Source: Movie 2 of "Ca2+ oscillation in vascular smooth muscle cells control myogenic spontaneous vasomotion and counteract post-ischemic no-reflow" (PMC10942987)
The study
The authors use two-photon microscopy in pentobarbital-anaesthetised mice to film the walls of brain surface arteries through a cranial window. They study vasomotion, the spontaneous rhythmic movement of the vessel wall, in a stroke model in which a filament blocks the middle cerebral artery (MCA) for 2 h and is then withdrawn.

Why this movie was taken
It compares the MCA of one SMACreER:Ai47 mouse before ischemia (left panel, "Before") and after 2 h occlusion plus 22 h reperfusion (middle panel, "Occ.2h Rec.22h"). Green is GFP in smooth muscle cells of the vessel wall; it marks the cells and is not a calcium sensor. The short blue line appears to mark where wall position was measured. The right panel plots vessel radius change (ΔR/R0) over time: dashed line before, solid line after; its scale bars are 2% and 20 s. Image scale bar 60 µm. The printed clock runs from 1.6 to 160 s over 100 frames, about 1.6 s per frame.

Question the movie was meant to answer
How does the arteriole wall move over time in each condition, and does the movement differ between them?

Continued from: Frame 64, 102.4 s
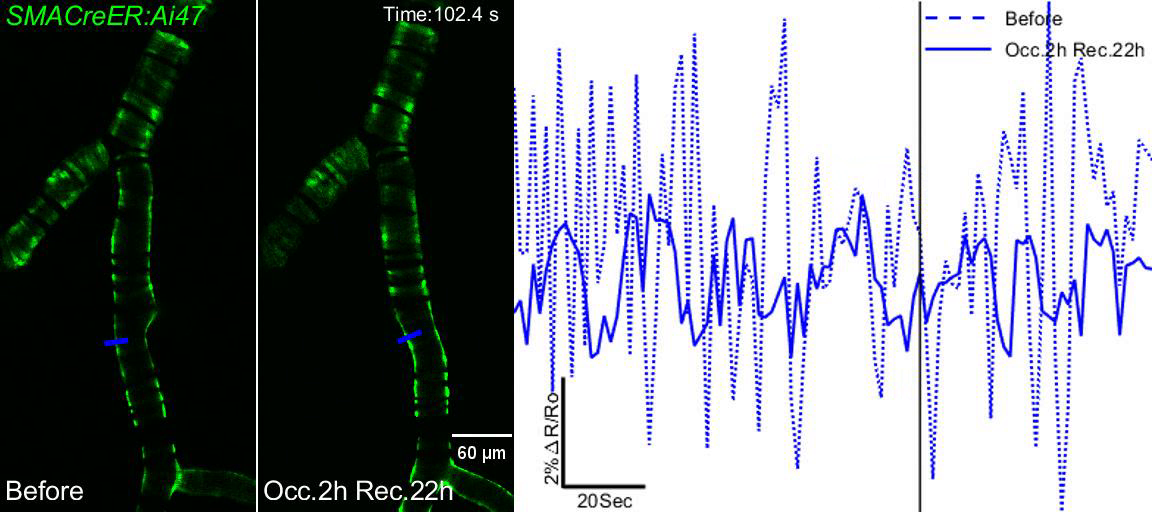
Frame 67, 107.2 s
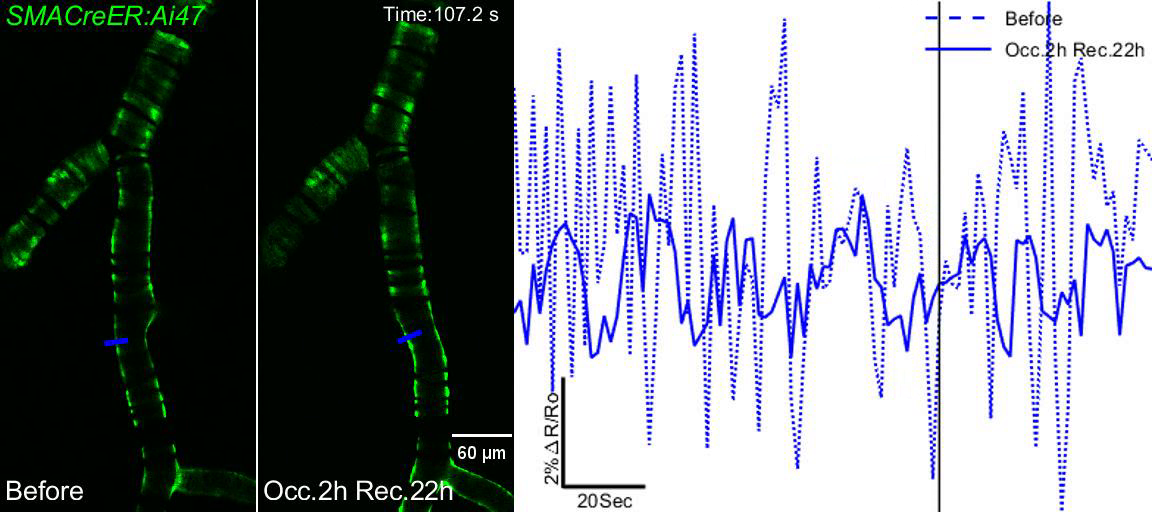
Before ischemia, the smooth muscle probably contracts strongly, then relaxes quickly. The artery narrows about 4.5% from 102.4 to 105.6 s, its deepest trough so far, then regains about 3% in one sample. From the 99.2 s peak, the full fall is about 6% over 6.4 s, so the shoulder does lead into one large contraction. Calcium may be rising in more muscle cells at once, although this GFP cannot show that. The trough comes about 13 s after the one at 92.8 s, an interval slow enough to be resolved but only one interval. Its single-sample tip and fast rebound could still include whole-vessel motion or measurement scatter.

After stroke, the wall narrows only about 0.9% by 104 s, then recovers about 0.7% over two samples. That dip stays above the 99.2 s low, so a gradual widening probably persists beneath the jitter, through partial relaxation or rising pressure. The GFP-labelled coat is unchanged in both conditions, so the injured artery again lacks the large contraction despite retaining its muscle.

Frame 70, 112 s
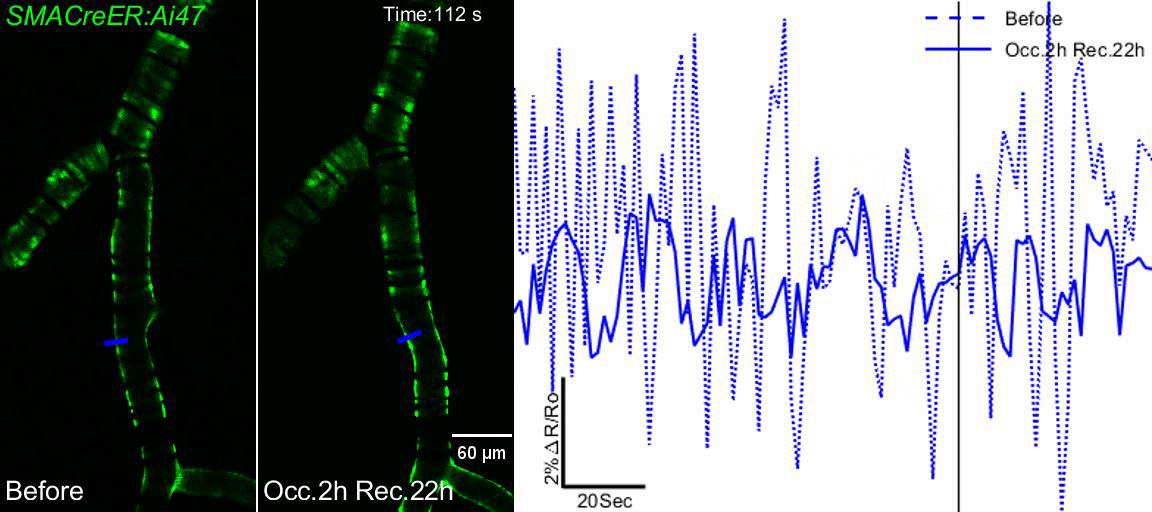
Before ischemia, the smooth muscle probably finishes its quick relaxation, then briefly holds the artery at an intermediate width. Radius gains about another 1% by 108.8 s, bringing the rebound from the 105.6 s trough to about 4%, or two thirds of the preceding fall. It then slips only about 0.5% over two samples. This partial recovery and pause suggest incomplete relaxation or poorly coordinated activity among coupled cells, another sign that healthy vasomotion waxes and wanes.

After stroke, the wall barely moves, widening only about 0.2% over the interval. The artery has merely regained its 102.4 s width, so the gradual widening I proposed at 107.2 s remains uncertain. Such a smooth stretch shows that measurement noise can be small, so some earlier one-sample jumps may be real wall or whole-vessel movements. With both arteries quiet and their GFP-labelled coats unchanged, this interval says little about the deficit.

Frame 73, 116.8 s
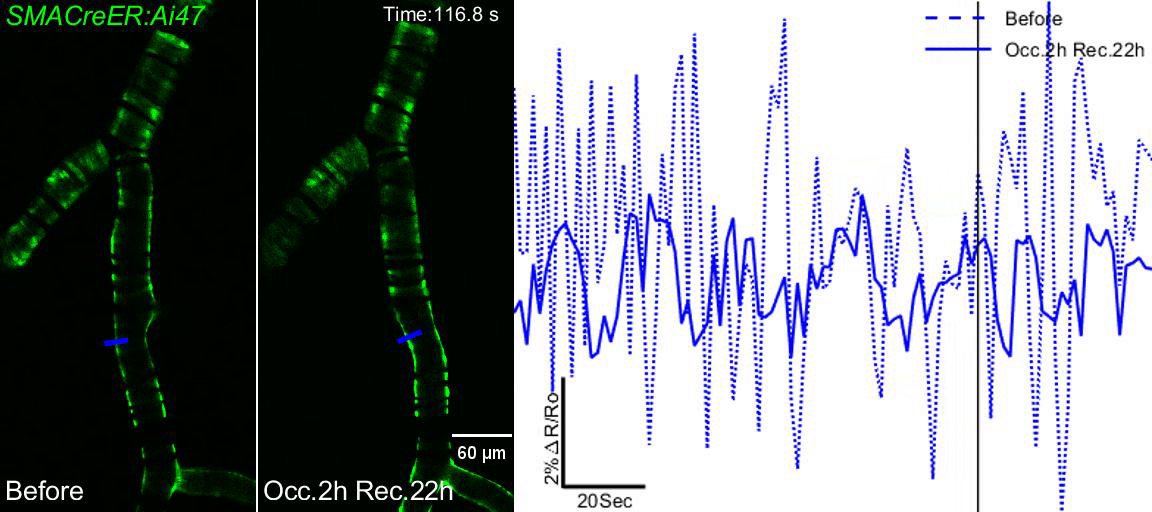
Before ischemia, the artery leaves its quiet stretch and the wall begins swinging quickly again. Radius widens about 1.4%, narrows about 1.8%, then widens about 2.5% by 116.8 s, reversing at every sample. This resembles the fast swings early in the recording. Muscle activity may be returning, but peaks only 3.2 s apart sit at the sampling limit, so heartbeat, breathing or whole-vessel motion could contribute. Calcium-driven contraction cannot be assigned to each reversal.

After stroke, the wall follows the same sequence of directions at much smaller size: about 0.7% wider, 0.5% narrower, then 0.3% wider. The match is coincidental between separate recordings. The artery keeps a net gain of about 0.5%, now nearly 2% above its 99.2 s low, which strengthens the gradual widening I left uncertain at 112 s. Partial smooth muscle relaxation or rising pressure could produce it. This wide phase comes nearly 30 s after the 88 s crest, so any slow rhythm is nearer 0.03 Hz here. The GFP-labelled coat is unchanged in both conditions.

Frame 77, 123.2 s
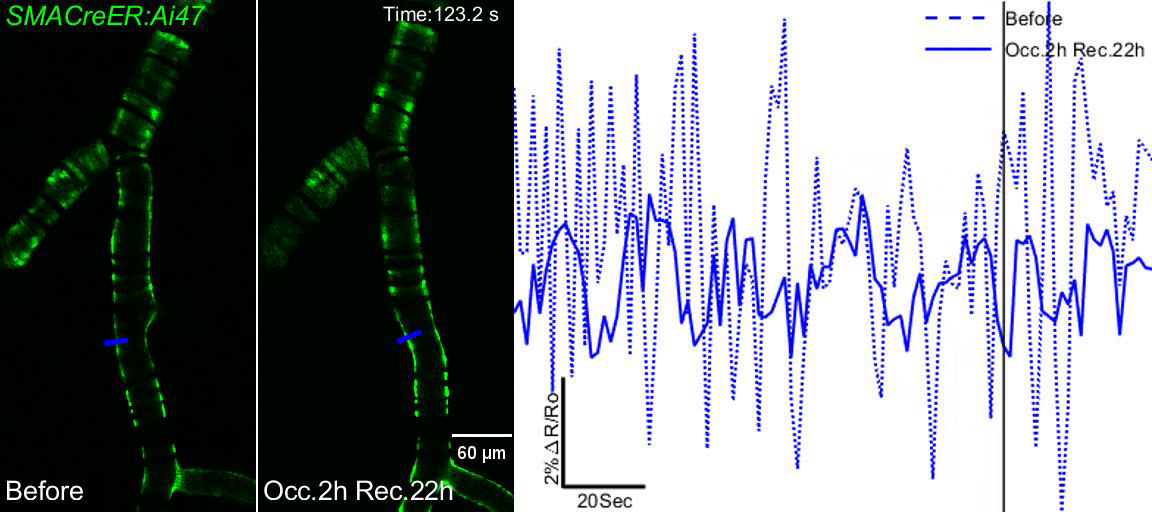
Before ischemia, the smooth muscle probably contracts sharply, then relaxes to let the artery reach its widest point since 68.8 s. Radius falls about 4.5% to a trough at 120 s, mostly in the last sample, then rises about 5.3% by 123.2 s. The trough itself is one sample and could include whole-vessel motion. The rise takes two samples and carries the artery past every width of the last 50 s, so larger movement is probably returning, as suggested at 116.8 s. The trough follows the one at 105.6 s by about 14 s, but with smaller reversals between them this does not show a regular cycle.

After stroke, the gradual widening ends. The wall narrows about 2% from 118.4 s without reversing, over half of it between 120 and 121.6 s, so injured muscle can probably still shorten quickly, unless pressure fell. The artery is now near its 99.2 s low, about 24 s later, nearer the earlier 0.04 Hz estimate. The GFP-labelled coat is unchanged in both conditions; the injured response is again smaller, not absent.

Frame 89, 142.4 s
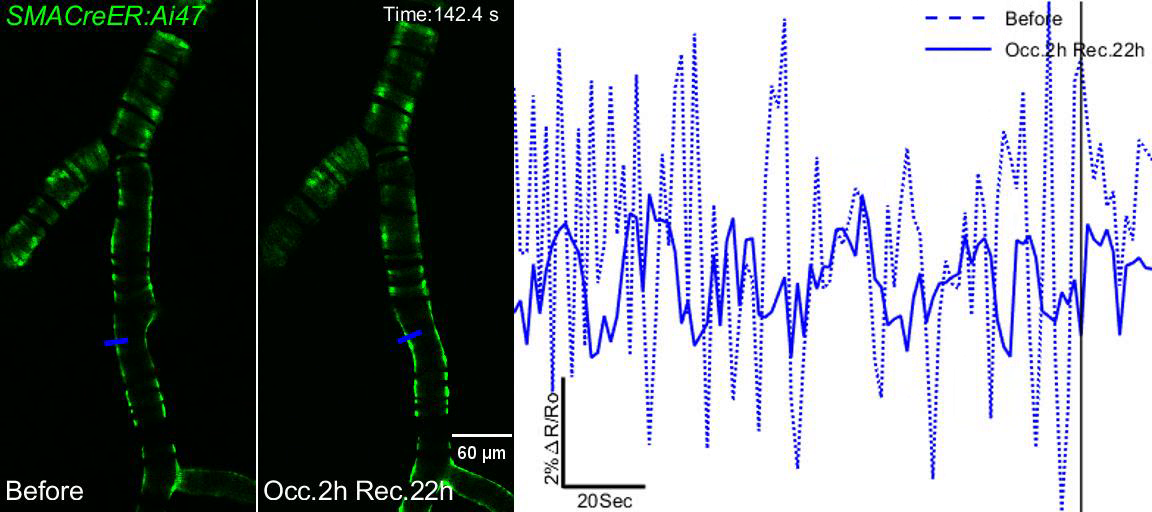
Before ischemia, the smooth muscle probably contracts and relaxes in its strongest run of the recording. From a 128 s peak, the artery narrows about 6.5% by 131.2 s, widens 8% by 134.4 s, narrows over 9% by 137.6 s and regains 8% by 142.4 s. These peaks are 6 to 8 s apart with about four or five samples per cycle, so vasomotion near 0.12 to 0.16 Hz is plausible, though aliasing remains possible. The largest swing amounts to about 1.6 µm, yet the GFP-labelled walls show no matching shift, so the run is known only from the plotted measurement. If such swings involved the whole circumference, fourth-power scaling would change local flow resistance by roughly 40%.

After stroke, the wall bottoms at 124.8 s, widens about 2% in one sample and holds until 129.6 s, too sustained for a jolt. It then narrows about 1.5% by 136 s, recovers partly and dips about 1% at 142.4 s. Wide phases now come only about 10 s apart, so my 0.04 Hz rhythm does not hold here. With the GFP-labelled coat unchanged, lost amplitude remains the clearest deficit.

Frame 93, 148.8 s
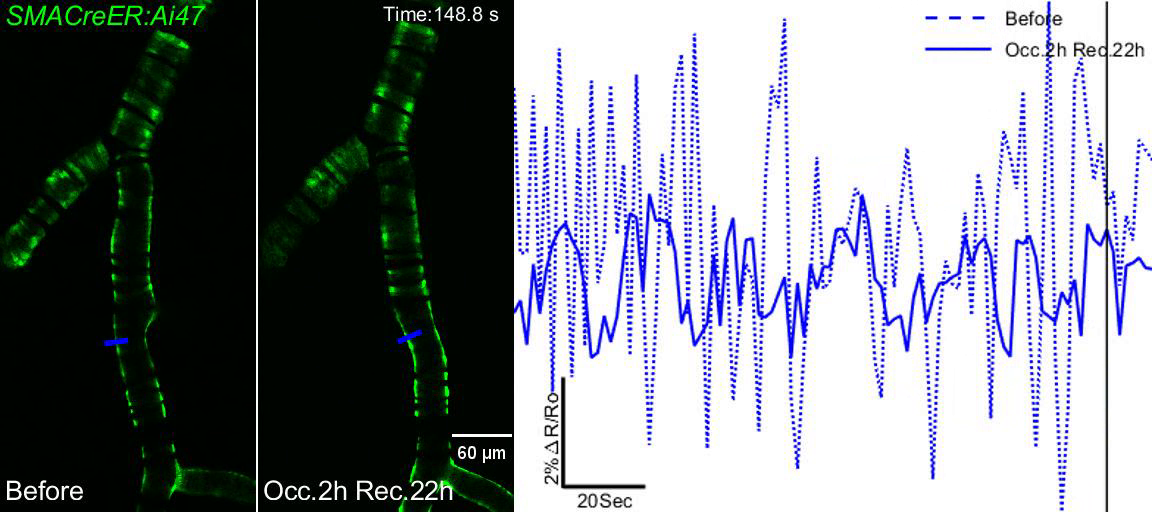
After stroke, the smooth muscle probably relaxes and lets the artery settle at a wider radius. The 142.4 s dip reverses with a roughly 2% widening in one sample, about twice the preceding fall, and the radius then stays within about 0.4% through 148.8 s. The dip itself may be a jolt, but the hold suggests real widening, resembling the step and plateau after 124.8 s. The muscle may relax quickly, or rising pressure may stretch the wall. This wide phase follows the last by about 18 s, so the 10 s spacing I noted at 142.4 s did not persist and the rhythm remains irregular.

Before ischemia, the muscle probably contracts partially as the strong run fades. The artery narrows about 2% by 145.6 s, recovers about 0.6%, then narrows again, losing nearly 3% overall without another deep trough. Vasomotion is waning again, so the conditions differ less here. The GFP-labelled coat is unchanged in both.

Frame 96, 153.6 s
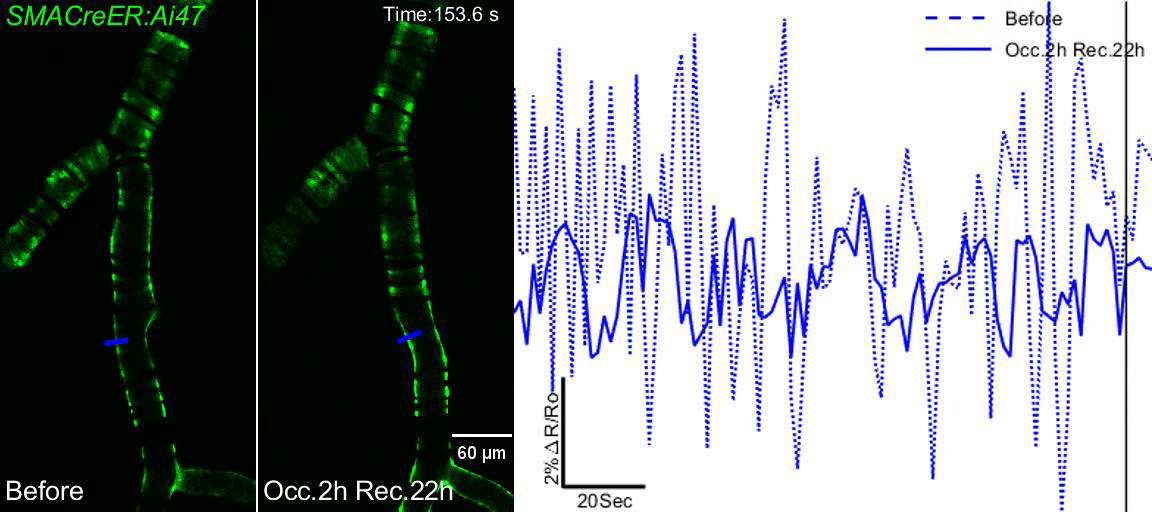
Both arteries narrow briefly and mostly recover, and here the injured wall moves almost as much as the healthy one. After stroke, radius falls about 0.4% by 150.4 s and about 1.5% more by 152 s, then regains about 1.3% by 153.6 s. Before ischemia, the artery widens slightly, narrows about 1.7% and regains about 1.2% at the same samples. The shared timing is coincidental between separate recordings.

Each trough is a single sample, so a whole-vessel jolt could explain either. After stroke, however, narrowing begins one sample earlier and leaves the wall about 0.7% below its 148.8 s width, with the plotted points staying near that level. Smooth muscle has probably regained a little tone, unless pressure fell, so the wider radius I described at 148.8 s was temporary. This dip matches the depth of the one 9.6 s earlier, only a weak hint of surviving vasomotion near 0.1 Hz.

The GFP-labelled coat shows no visible rearrangement. Healthy vasomotion remains in a quiet phase, so this similarity does not argue against the overall deficit.

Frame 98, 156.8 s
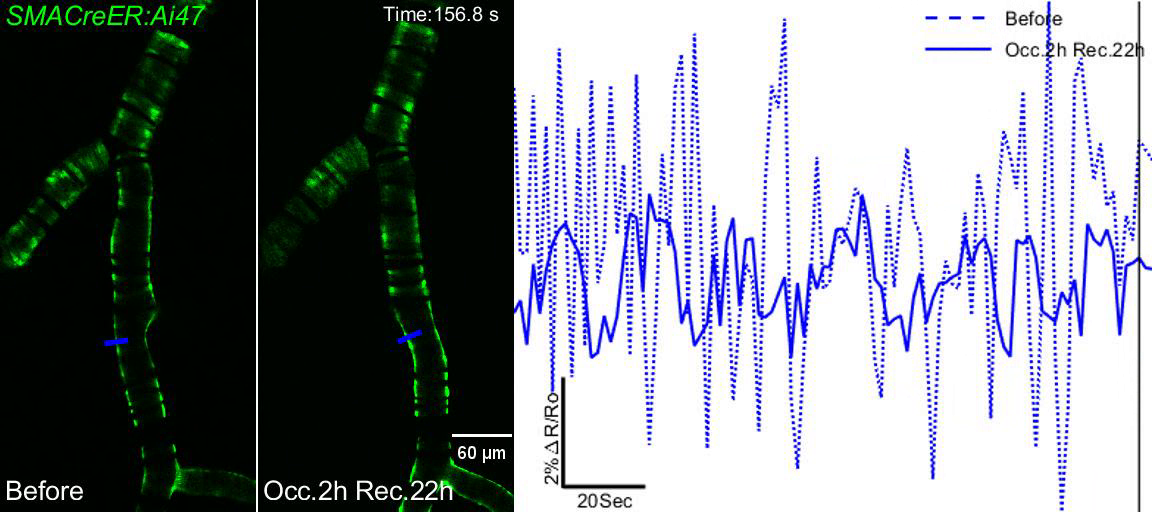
Before ischemia, the smooth muscle probably relaxes and lets the artery widen, ending the narrow spell that closed its quiet phase. Radius slips about 0.4% at 155.2 s, then rises about 1.8% by 156.8 s, putting it roughly 2.7% above the 152 s trough. Most of that rise takes one sample, so a passing jolt or measurement scatter remains possible. The artery was last this wide near 147 s, and several smaller reversals came between, so the spacing says nothing firm about a rhythm; the amplitude is far below the strong run.

After stroke, the wall barely moves, widening only 0.1 to 0.2%. The artery therefore keeps most of the slight narrowing noted at 153.6 s, consistent with steady tone, and the hint of a 0.1 Hz rhythm gains no support. The two conditions diverge again: healthy muscle resumes a modest swing while the injured wall idles, with the GFP-labelled coat unchanged in both.

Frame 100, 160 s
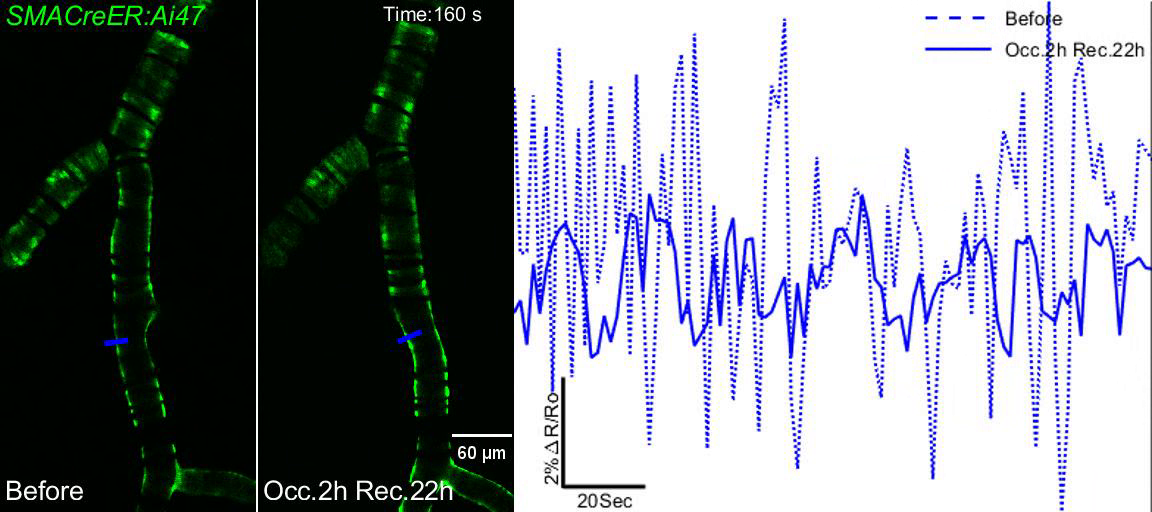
Both arteries end the recording quietly, with their smooth muscle probably holding nearly steady tone. Before ischemia, radius slips only about 0.3% from 156.8 s, so the preceding widening persists, making a passing jolt less likely. However, no return swing follows, so I overstated the divergence at 156.8 s. After stroke, the wall narrows by about 0.2%, mostly in the first sample, too little to identify a contraction.

Across the full recording, the plotted radius ranges over about 9% before ischemia and about 3% after. Healthy movement alternates strong runs with quiet spells but has no rhythm that stands out from random sample-to-sample change, so any 0.1 Hz vasomotion is not established here. The injured artery's smaller excursions are slower and smoother, with power gathered near 0.04 Hz, though their spacing wanders between 10 and 30 s. The GFP-labelled coat remains in place, so stroke probably weakens calcium cycling, coupling or contractility, or stiffens the wall, rather than removing muscle. This movie cannot separate those causes. One wall site in one mouse, sampled every 1.6 s and not visibly confirmed by the imaged walls, supports reduced amplitude better than any change in frequency.

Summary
Smooth muscle cells wrap this brain surface artery and set its radius by contracting and relaxing. In other work, calcium oscillations in these cells, coordinated through gap junctions, produce vasomotion (PMC13198173). GFP marks only where the cells are, so calcium and coupling remain inferred here.

Before ischemia, the plotted radius swung often and widely, but unevenly. Fast swings filled roughly the first 50 s, a large cycle of about 8% came at 62 to 72 s, movement was mostly modest from about 77 to 100 s, and the strongest run came at 128 to 142 s, with reversals of 6 to 9%.

After 2 h occlusion and 22 h reperfusion, the artery made small, slower excursions. It was wide near 35 and 88 s, narrow near 21, 70, 99 and 125 s, and settled by 160 s. Their power gathers near 0.04 Hz, but the spacing is irregular.

The banded coat persisted, without visible spasm or cell loss. Reduced movement therefore probably reflects weaker calcium cycling, coupling or contractility, or a stiffer wall. This study's calcium-sensor movie of another artery fits the first option: its smooth muscle signal spans about 30% before and about half that after stroke.

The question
The plotted wall moved in both conditions, but much less after stroke: about 3% total range against about 9% before. Swings of 3% or more occur about 30 times before ischemia and never after. The contrast is strongest around 62 to 72 s and 128 to 142 s, and nearly absent in quiet spells such as 81 to 88 s.

The movie answers for amplitude at this site, through the trace alone. The imaged walls do not move with the trace, although its largest pre-stroke swings, 1 to 1.6 µm, should show; stabilisation or compression may have removed the motion. Frequency is not settled. Vasomotion in rodent brain is usually placed at 0.05 to 0.25 Hz (PMC12361817), but successive pre-stroke samples are almost unrelated, so that trace mixes any vasomotion with faster movement or measurement scatter. The line crosses one wall, and pressure or whole-vessel motion could contribute. One site in one mouse cannot show how general the loss is or what causes it.

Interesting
1. The size of healthy wall movement waxes and wanes over tens of seconds. Coupling among muscle cells, or anaesthetic depth, may fluctuate. I am moderately sure of the pattern, unsure of the cause. Faster imaging of a smooth muscle calcium sensor at several sites, with blood pressure and breathing recorded, would test this.

2. The injured wall keeps a slow component near 0.04 Hz and sometimes steps quickly and then holds, as after 124.8 and 142.4 s. Its muscle may still relax fast but recruit fewer cells, or slow pressure waves may stretch it passively. Confidence is low to moderate, since only about six slow cycles were recorded. Cell-by-cell calcium imaging, plus constrictor and dilator challenges in isolated, pressurised arteries, would separate coupling, contractility and stiffness.

3. Opposite the measured site, the wall has a local inward kink before ischemia that looks smoother afterward, and it persists through the pre-stroke recording. Local tone or wall structure may have changed, but a different focal plane could explain it. Confidence is low. Matched z-stacks, with a lumen dye and a maximal dilator, would test it.

